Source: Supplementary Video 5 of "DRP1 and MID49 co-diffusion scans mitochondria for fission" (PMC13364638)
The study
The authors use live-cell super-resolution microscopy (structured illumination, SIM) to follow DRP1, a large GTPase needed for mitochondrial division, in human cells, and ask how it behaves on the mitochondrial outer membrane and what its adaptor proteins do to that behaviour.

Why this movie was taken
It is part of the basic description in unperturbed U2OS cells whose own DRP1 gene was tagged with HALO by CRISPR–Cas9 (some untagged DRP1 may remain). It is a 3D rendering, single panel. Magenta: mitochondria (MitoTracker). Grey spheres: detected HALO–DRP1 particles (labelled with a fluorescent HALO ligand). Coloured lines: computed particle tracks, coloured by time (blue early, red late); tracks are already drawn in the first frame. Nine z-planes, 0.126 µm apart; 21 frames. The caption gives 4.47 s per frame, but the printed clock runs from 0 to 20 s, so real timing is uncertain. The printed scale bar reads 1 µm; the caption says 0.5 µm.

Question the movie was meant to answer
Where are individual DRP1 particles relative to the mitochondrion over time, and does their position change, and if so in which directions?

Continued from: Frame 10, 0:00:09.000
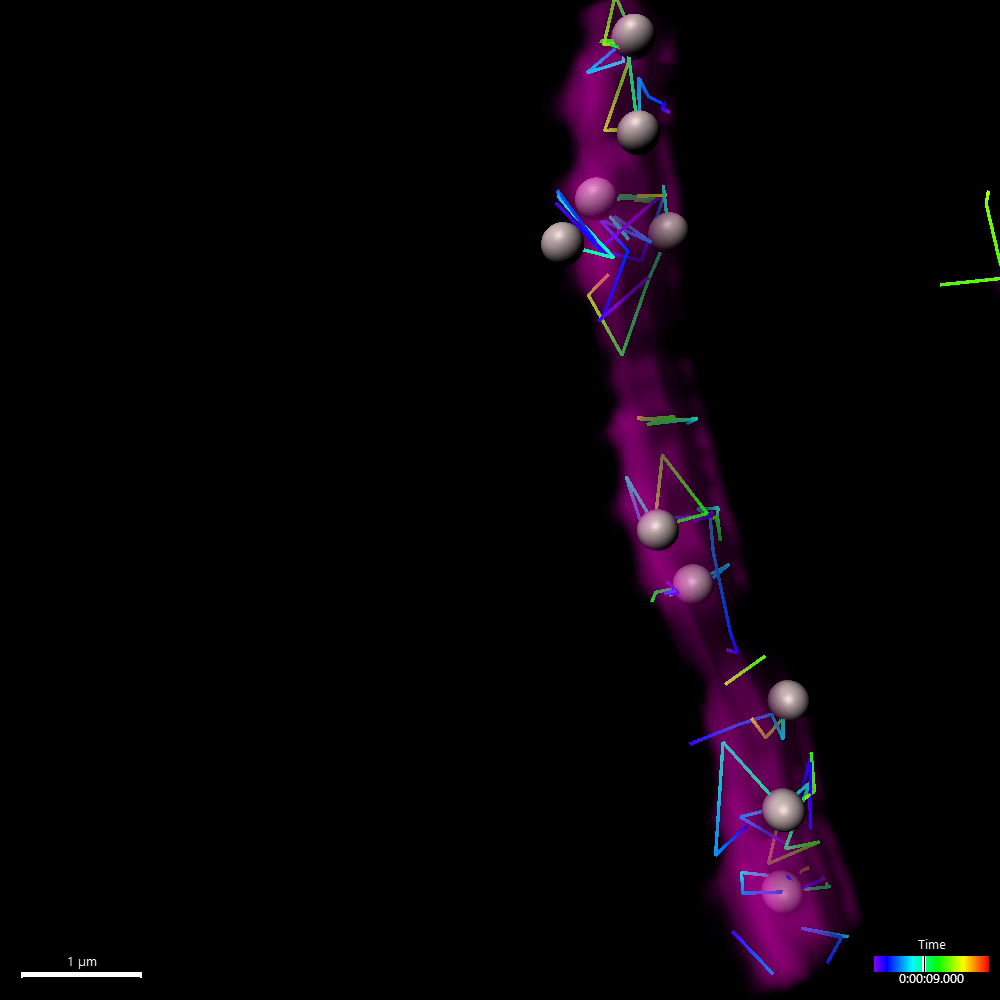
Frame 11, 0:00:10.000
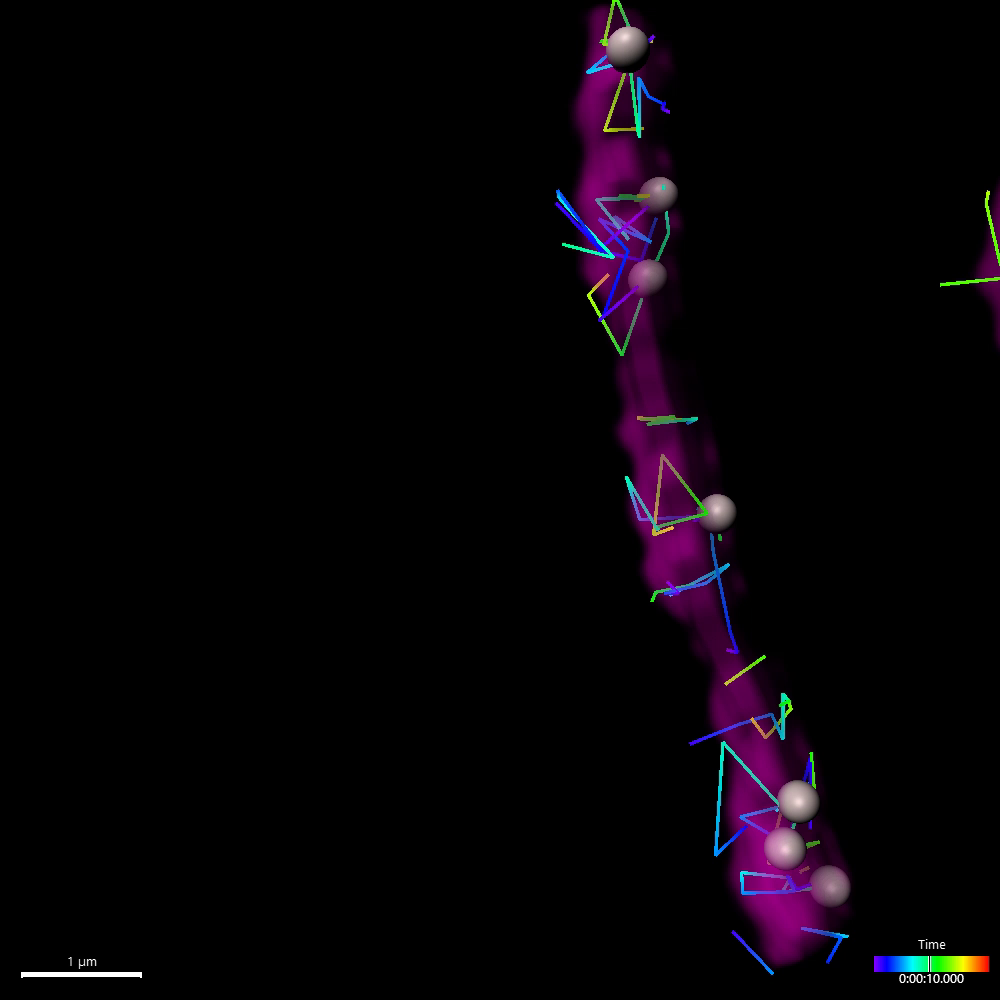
DRP1 assemblies cross the mitochondrion at both ends, while one keeps moving along it. In the upper bulge, the veiled particle crosses to the opposite flank by about 0.5 µm; near the lower end another crosses the same way by about 0.4 µm. The mitochondrion narrows rather than follows: one flank draws in by about 0.1 µm in the direction of these particles, but the other draws in against it, so passive carriage explains little. Its lower tip also draws back by about 0.2 µm. Thinning, tilting or a small change of focus could cause both. Meanwhile the bulge's other remaining particle takes a second step of about 0.4 µm toward the neck, as bounded diffusion or directed movement could produce.

The particle beyond the MitoTracker edge is gone and its track ends, making release from that site plausible. Where two tracks met at the lower end, two particles are detected again, favouring transient overlap or missed detection over lasting fusion.

Detections fall from ten to seven, but several tracks resume. Near the upper tip, only one particle remains, so whether it stayed or moved up from below is ambiguous. No division occurs.

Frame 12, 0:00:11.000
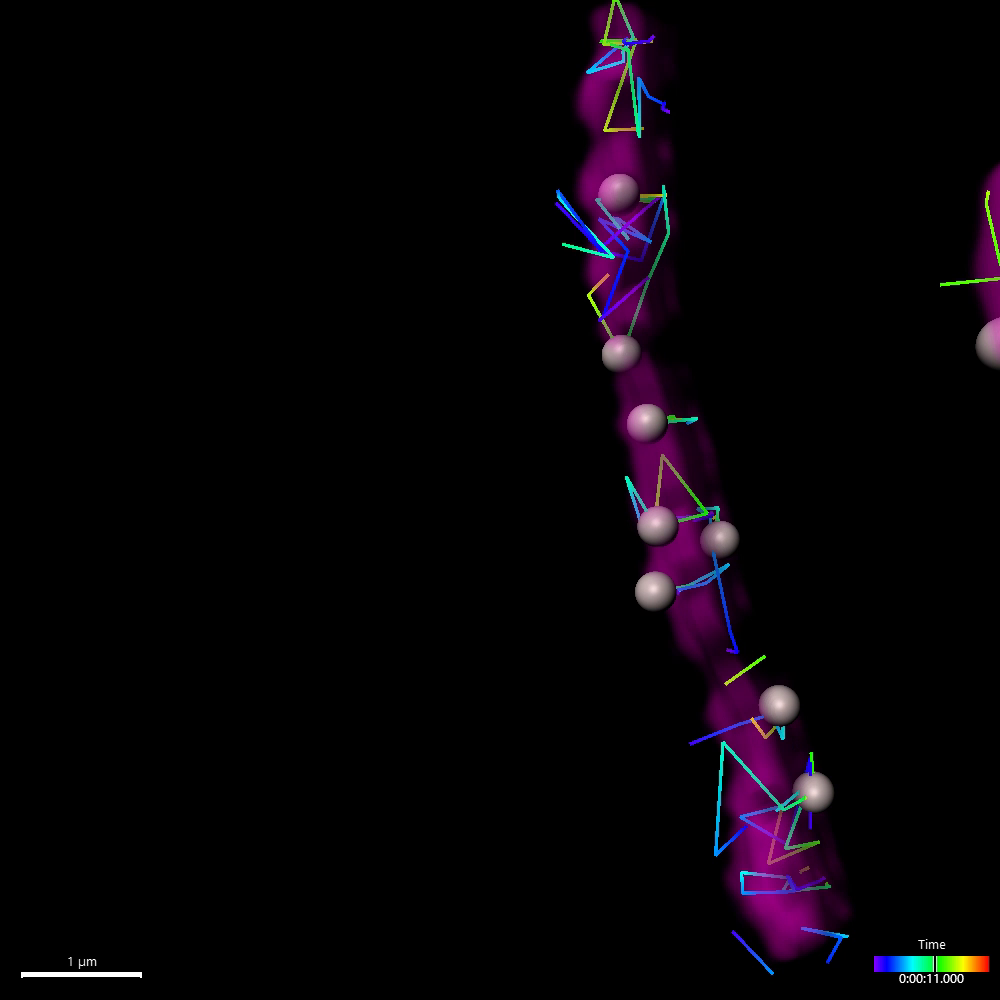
A DRP1 assembly now reaches the thin upper neck, ending that site's apparent lack of DRP1. It is linked to the bulge particle that had been moving lengthwise, taking a third, larger step of about 0.7 µm toward the lower end. The run looks directional, but the predrawn track next turns back into the bulge, so bounded diffusion may suffice. The particle hides the narrowest point, so tightening beneath it cannot be judged, but the two sides have not separated.

Its bulge neighbour crosses back by about 0.3 µm, reversing much of its last step, while the bulge itself barely shifts. Near the middle, another particle moves roughly 0.2 µm toward the lower end.

Detections on this mitochondrion change only from seven to eight, but occupancy shifts inward: four come back on existing tracks from below the neck to the lower half, probably as assemblies regrow, rebind or are redetected, while the upper-tip particle and two near the lower end are lost. Both of those lower-end tracks continue later, so fluctuating signal, brief unbinding or missed detection fits better than lasting release.

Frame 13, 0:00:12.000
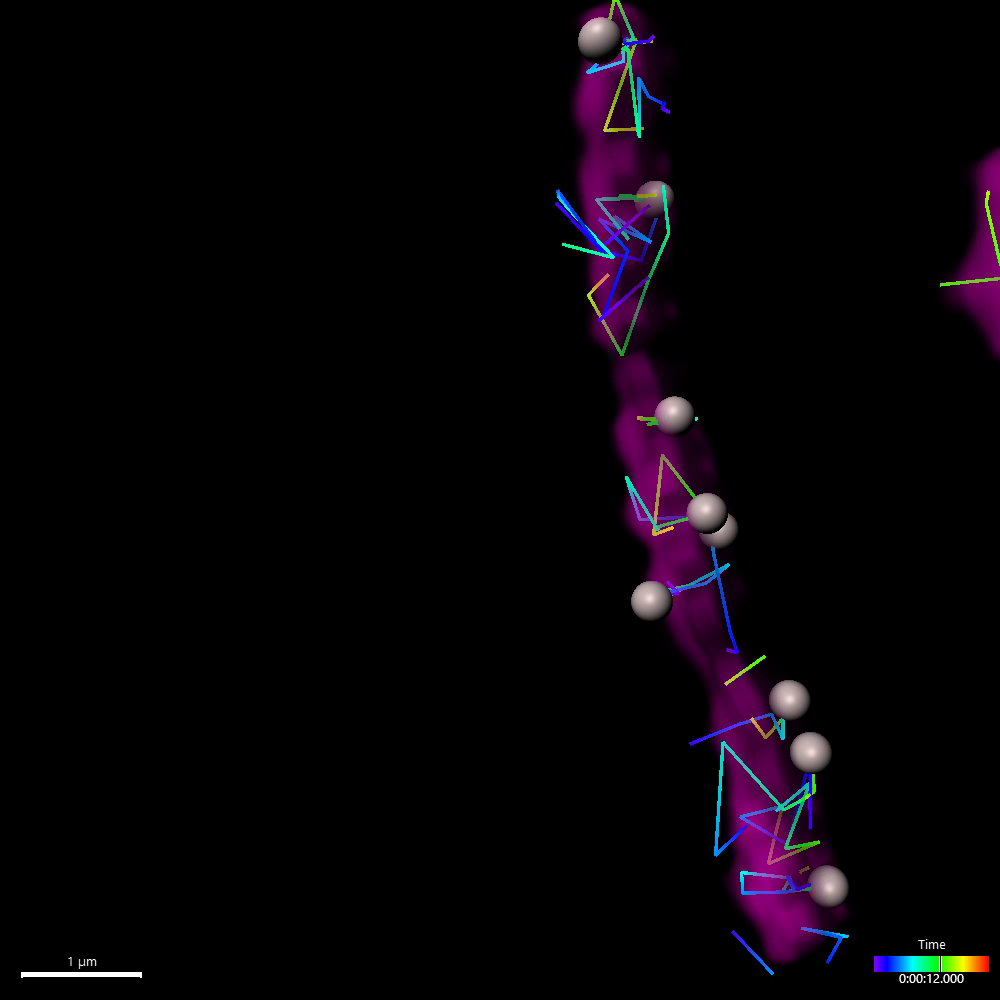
DRP1 does not stay at the upper neck: the particle that reached it is undetected one time point later. Its track resumes back toward the bulge, so a brief visit with fluctuating signal or a missed detection fits better than a lasting assembly. The neck, no longer covered by the particle, looks narrow and dim, but no separation is clear.

Elsewhere, crosswise movement dominates. The bulge particle and two mid-tubule particles cross toward the same flank by 0.2–0.4 µm while the mitochondrion's edge barely follows, arguing against passive carriage. The bulge particle thus undoes its last crossing, as back-and-forth diffusion would. One crossing brings two particles into near overlap, but both remain distinct, so this is proximity, not fusion. Near the lower end, another steps about 0.3 µm lengthwise toward the upper end.

DRP1 is redetected on existing tracks near both ends, probably by regrowth, rebinding or recovered detection.

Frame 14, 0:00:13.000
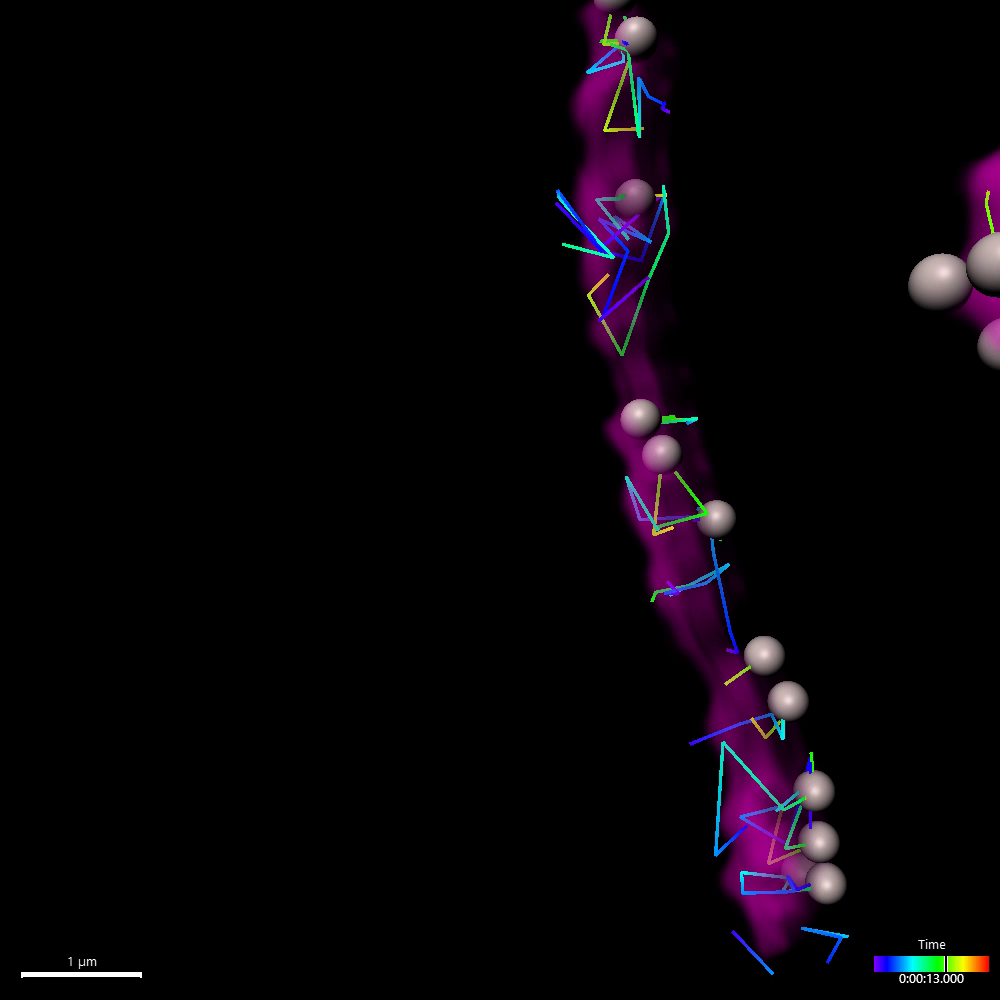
DRP1 assemblies that came close together now move apart, and the upper neck passes through DRP1's visit undivided. With no particle covering it, the neck is still joined by a continuous MitoTracker band, so it was probably narrow or dim rather than severed.

Of the nearly overlapping mid-tubule pair, one assembly moves about 0.6 µm inward and toward the upper end while its partner barely shifts, supporting independent assemblies in brief proximity. Just below the neck, another crosses by about 0.3 µm, while the flank shifts less than half as far the same way. The bulge particle partly reverses its last crossing, and one near the lower end steps about 0.3 µm lengthwise toward that end.

Detections rise from nine to twelve. A track begins in the lower half, consistent with recruitment, while another ends at the opposite flank, where release is possible. Three particles also appear together on the neighbouring mitochondrion, so a shared change in detection or focus may contribute.

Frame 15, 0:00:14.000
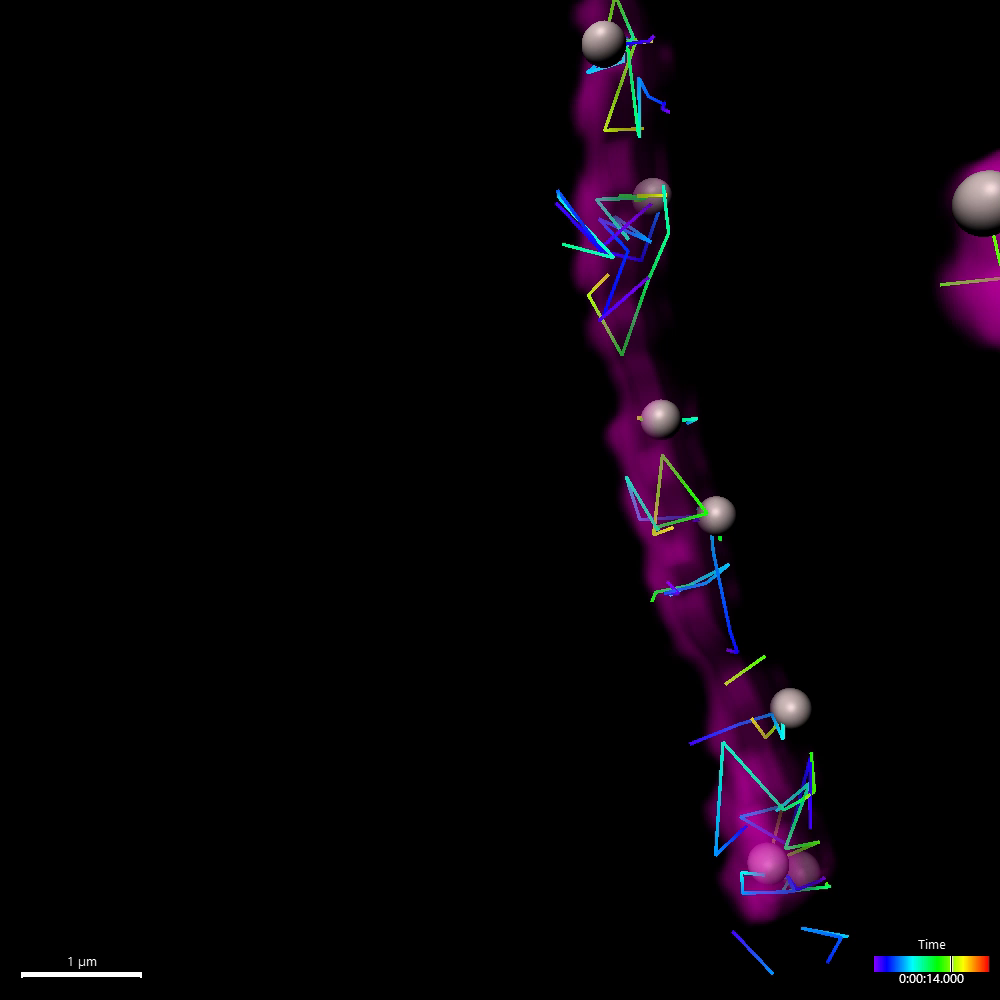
DRP1 assemblies continue short crosswise excursions while their number on this mitochondrion falls from twelve to seven. Near the lower end, one crosses inward from the flank by about 0.5 µm and becomes veiled. The assembly just below the neck swings back by about 0.2 µm, partly undoing its last crossing, and the bulge particle shifts a similar distance the same way. The opposite flank hardly moves at these places, so diffusion around the membrane or exchange between sites fits better than passive carriage. Two assemblies, at mid-tubule and in the lower half, barely move.

Three of the lost particles, two of them at mid-tubule and the start of the lower segment and one near the lower end, have tracks that resume, favouring fluctuating assembly or missed detection. One at the lower tip shows no clear continuation, so release is possible there. The neighbouring mitochondrion drops from three particles in view to one, strengthening the case that shared changes in detection or focus inflate these swings.

The mitochondrion's lower tip draws back by about 0.3 µm and rounds, through retraction or tilting in depth. No detached fragment appears, and the neck stays continuous.

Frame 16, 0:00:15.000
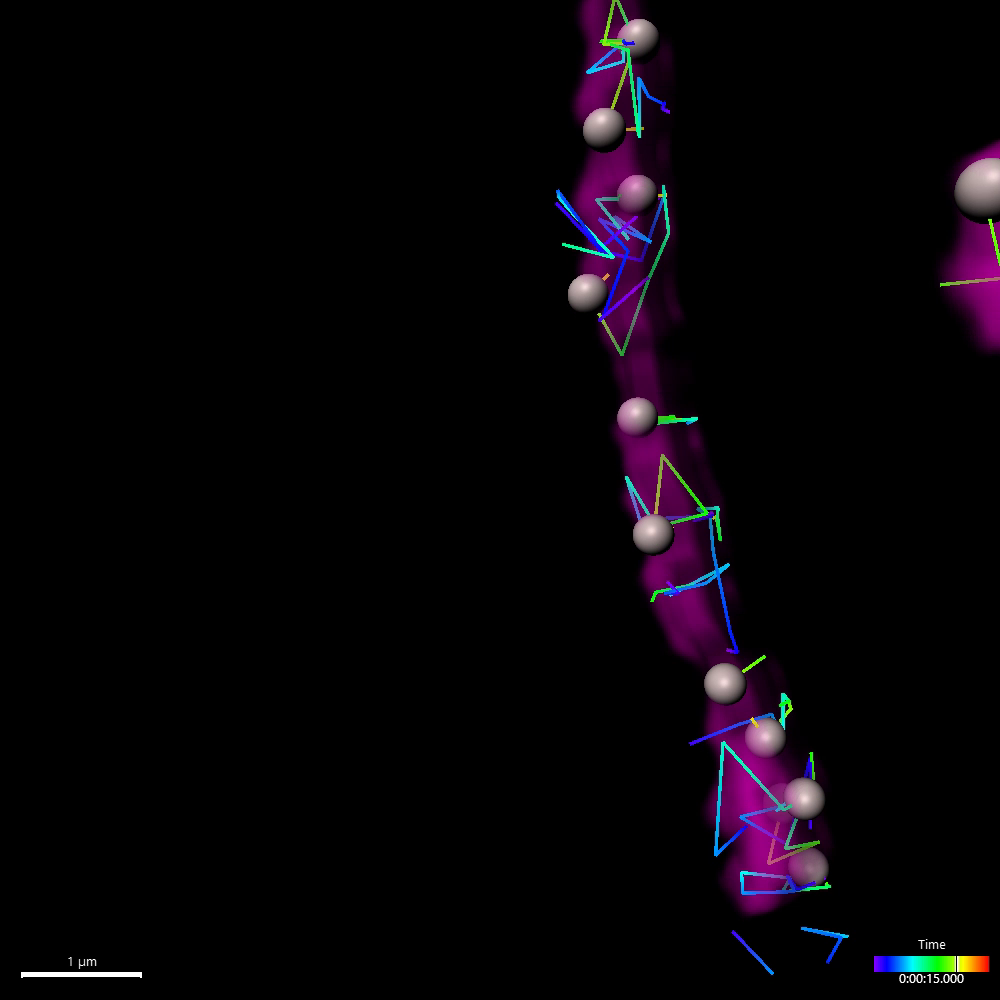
One DRP1 assembly now shows movement in both directions on the same track. Near the lower end, the assembly that had just crossed inward is linked about 0.5 µm lengthwise toward the upper end, becoming more veiled as though deeper. Its neighbour at the tip barely moves. Just below the neck, another assembly crosses by about 0.2 µm while the nearby mitochondrial edge shifts slightly the opposite way, so passive carriage cannot explain it. At the start of the lower segment, one reappears about 0.4 µm away across the tubule, and the one below it moves obliquely inward by about 0.3 µm.

Detections rise from seven to eleven, mostly on existing tracks, so regrowth, rebinding or recovered detection fits better than wholesale recruitment. Only the edge of the neighbouring mitochondrion is in view, so its single particle is a weak control. The track that visited the neck is detected again on the bulge's flank, supporting a brief visit and return. At mid-tubule, an assembly reappears about 0.65 µm toward the lower end as its former partner vanishes, so the linker may have swapped them. The neck remains continuous.

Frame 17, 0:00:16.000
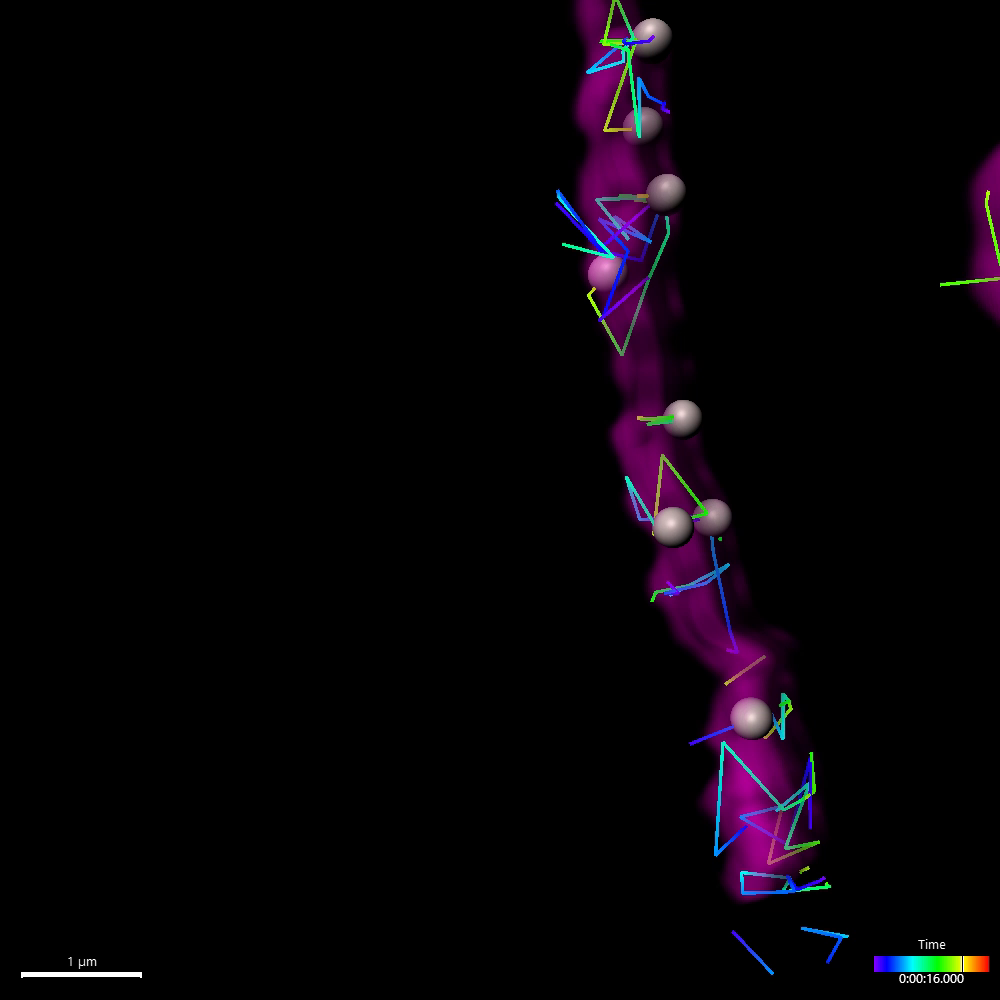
DRP1 assemblies in the upper two-thirds of the mitochondrion now cross mostly toward the same flank. Three of them, on either side of the neck, move by about 0.25–0.4 µm, while the organelle's outline there barely follows. Because they move together, the mitochondrion could be rolling about its own axis, which would carry surface particles without moving its edges; unequal steps, and one lower assembly crossing the opposite way by about 0.2 µm, make this an incomplete explanation. Just above the neck, another moves obliquely by about 0.25 µm and becomes strongly veiled, as expected if it passes deeper around the tubule.

The mitochondrion also bends: at the start of the lower segment a shoulder pushes outward, where the organelle kinks below a narrowing. At mid-tubule, two assemblies are again detected side by side, supporting separate particles but not settling the possible identity swap.

Detections fall from eleven to eight, with the lower end almost emptied. No drawn track runs clearly beyond this time, so an ended track here says little about release, and the neighbouring mitochondrion loses its only particle in view, so a shared focus or detection change may contribute. The neck remains continuous.

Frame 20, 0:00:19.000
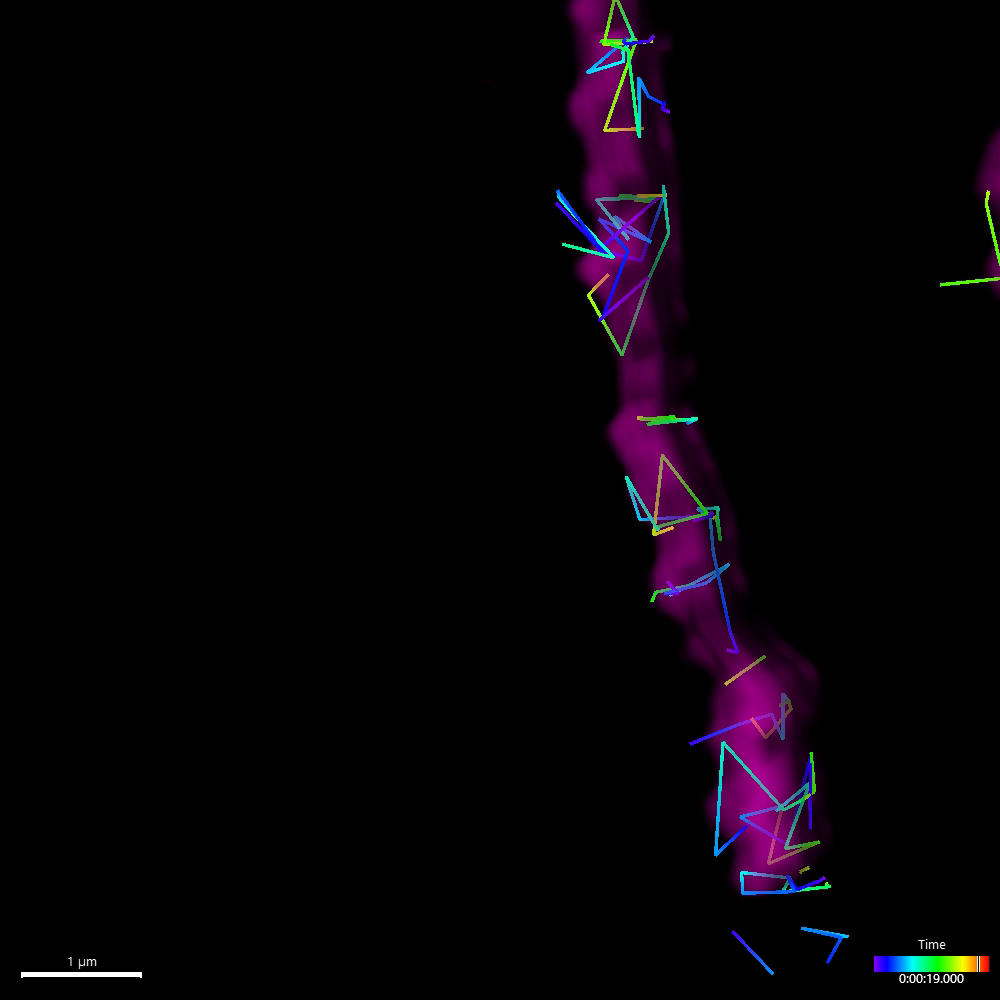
No DRP1 assembly is detected on either mitochondrion from clock 0:00:17 onward: all eight vanish from the main one in one step and none returns through 0:00:19. Simultaneous release from the whole organelle is unlikely, because assemblies until now came and went individually. MitoTracker persists with similar brightness along the main tubule, arguing against wholesale loss of focus. The tracks also contain no segments from these last times, so particle detection probably stopped, either through dimming of the HALO ligand or because the analysis ended. DRP1 movement cannot be judged here.

The mitochondrion keeps remodelling. At the start of its lower segment the shoulder first subsides, then pushes outward again by roughly 0.2–0.3 µm in the last step, so this bend flexes back and forth. With the spheres gone, formerly covered sites show no break and the upper neck remains continuous, so the tracked lengthwise and crosswise movements have not ended in visible division.

